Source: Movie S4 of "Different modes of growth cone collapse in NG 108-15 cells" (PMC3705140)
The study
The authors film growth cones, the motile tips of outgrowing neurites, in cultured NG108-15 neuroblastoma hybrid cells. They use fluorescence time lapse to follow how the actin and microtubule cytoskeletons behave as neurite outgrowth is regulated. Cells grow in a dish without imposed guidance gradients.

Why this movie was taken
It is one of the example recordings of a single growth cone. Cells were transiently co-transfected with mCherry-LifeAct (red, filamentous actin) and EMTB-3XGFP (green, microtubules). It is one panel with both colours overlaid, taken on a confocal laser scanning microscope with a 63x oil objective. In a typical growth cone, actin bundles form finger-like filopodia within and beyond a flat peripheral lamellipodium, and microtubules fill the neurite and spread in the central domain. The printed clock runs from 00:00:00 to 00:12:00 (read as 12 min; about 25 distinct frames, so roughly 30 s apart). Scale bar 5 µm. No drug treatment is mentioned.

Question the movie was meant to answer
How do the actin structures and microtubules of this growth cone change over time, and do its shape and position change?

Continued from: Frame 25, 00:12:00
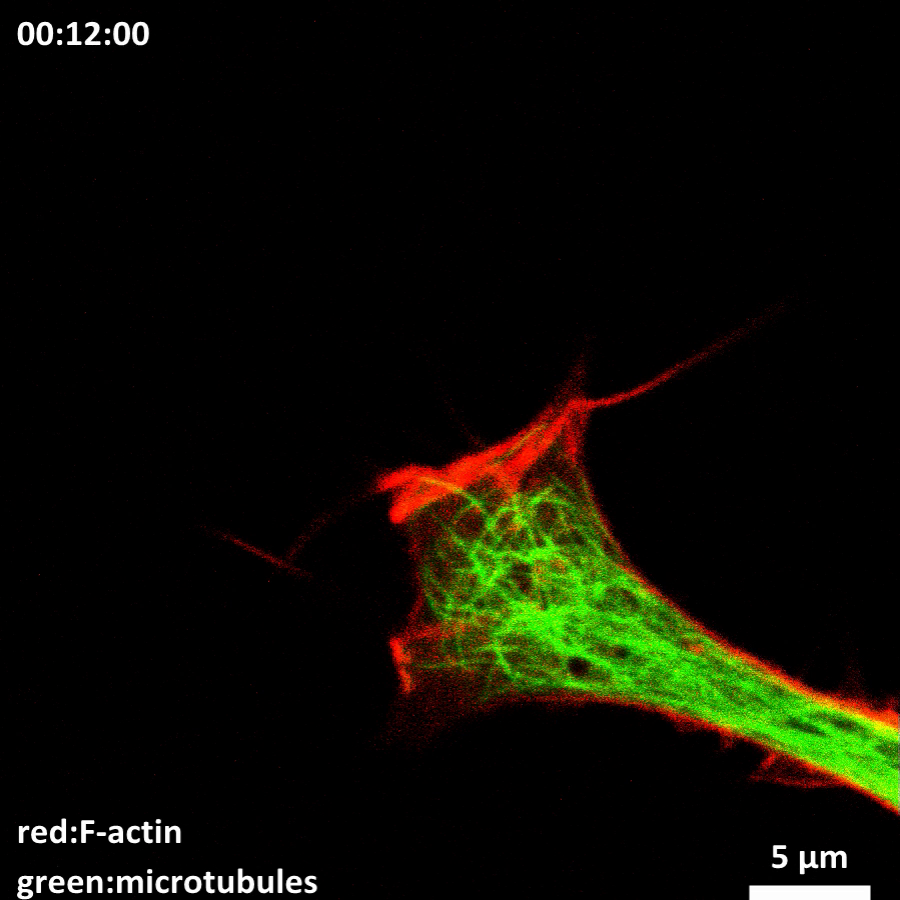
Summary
A growth cone advances when actin assembly at its edge outpaces rearward flow and contraction, and adhesion lets it hold new ground; microtubules then follow. Here that balance favours retraction. At 0:00 the cone is a broad fan of filopodia and veil, with about ten fine microtubules in it. By 1:30 the central filopodia sweep sideways and the veil draws back, although some side filopodia lengthen. From 3:00 to 6:00 the fan collapses: flank bundles move inward, central filopodia merge into a transverse actin band, and the right horn gives way last. Retraction then slows. A small actin veil appears on the basal filopodium at 6:30; the filopodium kinks there by 8:30, touches the left bundle by 10:00, and the joined loop largely collapses by 11:30.

Microtubules are repeatedly gathered into looped or arched arrays behind the actin, probably by rearward flow and compression, perhaps helped by forward delivery from the neurite, then loosen and re-enter the edge. One persists in the basal filopodium until 4:00, then vanishes within 30 s although the actin bundle remains. Retraction continues despite re-entry elsewhere. The shaft remains extended, but its base thins from nearly 5 to about 3.4 µm by 9:00. Myosin, adhesions and flow were not imaged, so these causes remain inferred.

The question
The movie answers the descriptive question clearly and the causal one only partly. Actin changes from a filopodial fan (0:00) to a narrowed, crowded array (3:00), a concave transverse band (6:00) and a compact edge (9:00-12:00). Microtubules change from a meshwork with many fine branches in the veil to thick strands and arches (4:30-7:30), then a looser network that still probes the edge (12:00). The cone narrows, its area in view falls by about half, and its distal edge retreats by roughly 6-8 µm, mostly in the first 6 min, while the neurite does not visibly withdraw, so there is no net advance or convincing turn. One untreated cone at 30 s intervals cannot show which polymer leads, or exclude a light-induced collapse. Another cone in this study, filmed every 10 s, advanced by several micrometres in 8 min, so imaging does not always cause collapse, though light doses may differ.

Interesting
1. Actin spikes up to nearly 4 µm sprout along the shaft from 11:30 while the tip contracts. Actin regulators or monomer freed by the collapse might support assembly there. The spikes are clear; the link is speculative, since a filopodium nearly 5 µm long came and went on the shaft around 5:00. Counting spikes across many cones, and locally triggering tip retraction, would test it.

2. The basal filopodium bends sharply, with LifeAct concentrated at the kink (8:30-9:00), where a side veil had formed earlier. The kink slides about 2.5 µm toward the cone between 8:00 and 11:00, so a fixed adhesion is unlikely to explain it alone; buckling, rearward flow or a cofilin-softened stretch of bundle [PMC9068697] could. I am confident of the bend and its movement, but not of the cause. Imaging cofilin and paxillin, or cutting the filopodium by laser and measuring recoil, would separate these.

3. LifeAct puncta are numerous in the central domain and neurite at 0:00, but detectable ones fall to roughly half by 4:30 and are scarce later. Endocytic or other actin patches may disassemble as the cone contracts. Confidence is low: the diffuse LifeAct signal there rises rather than bleaching, so a thicker, brighter cone or a focal shift could hide them. Z-stacks with an endocytic marker and steady-state control cones would help.

